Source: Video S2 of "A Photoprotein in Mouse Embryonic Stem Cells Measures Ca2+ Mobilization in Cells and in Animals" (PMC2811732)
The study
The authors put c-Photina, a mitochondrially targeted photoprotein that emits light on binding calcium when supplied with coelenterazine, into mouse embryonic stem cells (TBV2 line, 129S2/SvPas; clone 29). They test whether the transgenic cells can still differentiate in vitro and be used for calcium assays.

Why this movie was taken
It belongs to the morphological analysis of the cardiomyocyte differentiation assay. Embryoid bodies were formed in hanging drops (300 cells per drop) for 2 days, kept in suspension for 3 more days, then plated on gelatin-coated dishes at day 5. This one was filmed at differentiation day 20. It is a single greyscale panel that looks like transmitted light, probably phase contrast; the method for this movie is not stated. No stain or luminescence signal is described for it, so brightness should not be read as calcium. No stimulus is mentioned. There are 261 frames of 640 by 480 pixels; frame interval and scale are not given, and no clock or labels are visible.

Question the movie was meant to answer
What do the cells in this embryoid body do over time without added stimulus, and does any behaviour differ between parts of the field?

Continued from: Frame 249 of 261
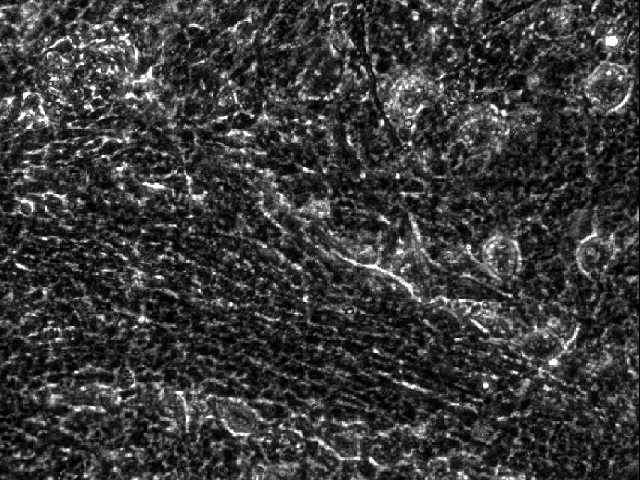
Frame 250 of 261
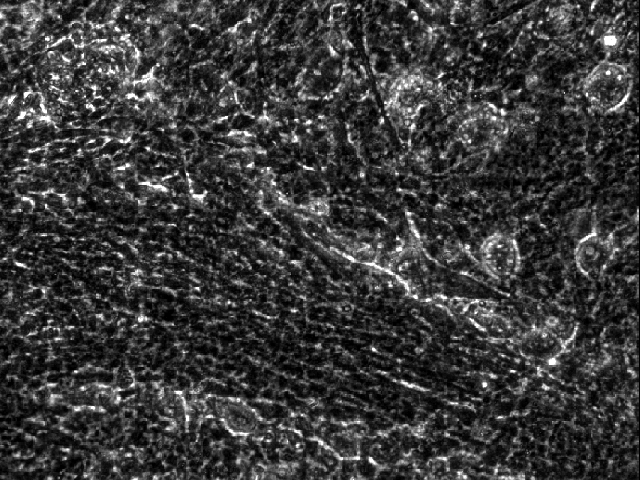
The contractile tissue along the aligned sheet's border is shortening again, the fourteenth full twitch, one frame after the granular mass moved. In one frame the border's bend, the spindle-shaped process and the ring-shaped fleck inside the sheet move together toward the mass. The nearest rounded cell moves about two-thirds as far as the border, the small granular cell at the border's upper end a little over half, and the large outlined cell across the sheet about a third. The movement fades with distance, so it is a pull and not a whole-field shift.

Fibres in the middle of the sheet move with the border, so the deep sheet is being carried and has not joined in so far. The large outlined cell is again drawn in, as in other twitches where the deep sheet stays passive.

The onset comes 20 frames after the thirteenth, an ordinary gap. A pacemaker in or near the mass, probably of immature cardiomyocytes, remains the best explanation, but the muscle type is unproven.

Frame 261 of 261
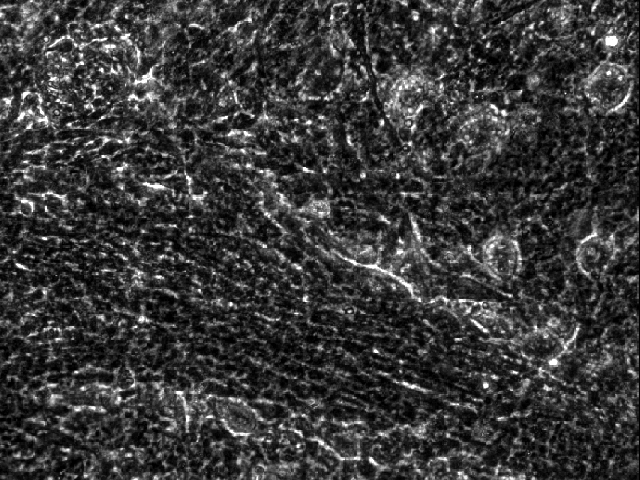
The contractile tissue has recoiled from its fourteenth twitch and ends the movie at rest. The pull peaks at frame 251 without recruiting the deep sheet. By about frame 255 the border's bend has eased from its kink into the gentle resting curve, and the spindle-shaped process, the rounded cells and the large outlined cell have drifted back with it. No new pull appears by frame 261.

Over the whole movie, this embryoid body makes fourteen full twitches with no stimulus described, 12 to 31 frames apart and about 18 on average. The longest gap contains the twitch that stayed in the granular mass at frame 168. In most twitches the mass moves one frame before the sheet, the region up to the border always follows, and the deep sheet joins in six, while outlying cells are passively tugged. Return to the same shape favours elastic recoil over migration. Spontaneous immature cardiomyocytes, paced from in or near the mass and coupled unevenly to the sheet, explain this best, but sarcomeres, cardiac markers, voltage and calcium are not seen.

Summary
This day-20 embryoid body beats throughout the movie with no stimulus described. Frame 1 catches it relaxing from a contraction, and fourteen full twitches follow, starting at about frames 14, 28, 41, 62, 82, 105, 121, 140, 155, 186, 201, 213, 230 and 250. Each time the aligned sheet's border is pulled toward the granular mass, peaks within one or two frames of its start and recoils over about four or five more. Gaps run from 12 to 31 frames and average about 18. At frames 168 to 174 the mass twitches alone; counting that event, gaps run from 12 to 23 frames and average about 17.

In mouse stem cell-derived cardiomyocytes, spontaneous beating depends on L-type calcium channels and sodium–calcium exchange and is modulated by sarcoplasmic reticulum release and the pacemaker current [PMC6042741]. That probably happens here, with attachments and matrix passing the pull to neighbours and restoring the resting shape. The tissue shows no clear lasting migration or rearrangement. Voltage, calcium and sarcomeres are not visible.

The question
The movie largely answers it. Without a described stimulus, the cells contract and recoil repeatedly, with moderately variable timing. Regions differ in three ways. The granular mass visibly moves one frame before the sheet in eleven of fourteen twitches, faintly in some, and the sheet never visibly leads. The region between the mass and the border shortens in every twitch. The deep sheet shortens along its own length in only six (starting at 41, 62, 105, 155, 186 and 230), when its far end is pulled farther than the border and the large outlined cell across the sheet hardly moves; in the other eight it is carried along and that cell is drawn in slightly. Rounded cells outside the sheet follow by about half the border's movement or less, as passive neighbours would. Spontaneously beating cardiomyocytes paced from in or near the mass are likely. Their identity and the beat rate in seconds remain unanswered.

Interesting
1. The mass moves first (frames 40, 120, 229, 249) and once contracts alone (168 to 174), inside the sheet's longest gap. This looks like a pacemaker region whose impulse once failed to spread. I am confident of the movements and moderately sure of the reading; separate beating groups are the alternative. Voltage or calcium imaging of the mass and sheet together would decide, and a laser cut between them should stop the sheet if the mass drives it.

2. The deep sheet joins only some beats (compare frames 106 and 122). The gap before a beat does not predict this clearly: it joined after 13 to 31 frames and failed to join after 12 to 20. Patchy coupling through non-muscle cells is a likely cause, since gap junctions carry excitation and fibroblasts or matrix can disturb it [PMC4217357]. I am confident of the pattern and unsure of the cause. Staining this field for troponin T and connexin 43, or testing a gap-junction blocker, would help.

3. Beat timing varies about twofold even with the mass-only twitch counted. In the same study's day-15 movie, twitches recur mostly evenly, about ten frames apart, with one longer gap, but without known frame intervals the two rates cannot be compared. Longer recordings with a known interval, and a funny-current blocker such as ivabradine, would test whether pacemaker current sets this variation.

4. Recoil to nearly the same shape after fourteen twitches suggests elastic matrix and attachments. I am fairly sure of the return and unsure of its mechanical basis; blebbistatin, mild matrix digestion and traction-force microscopy would test it.

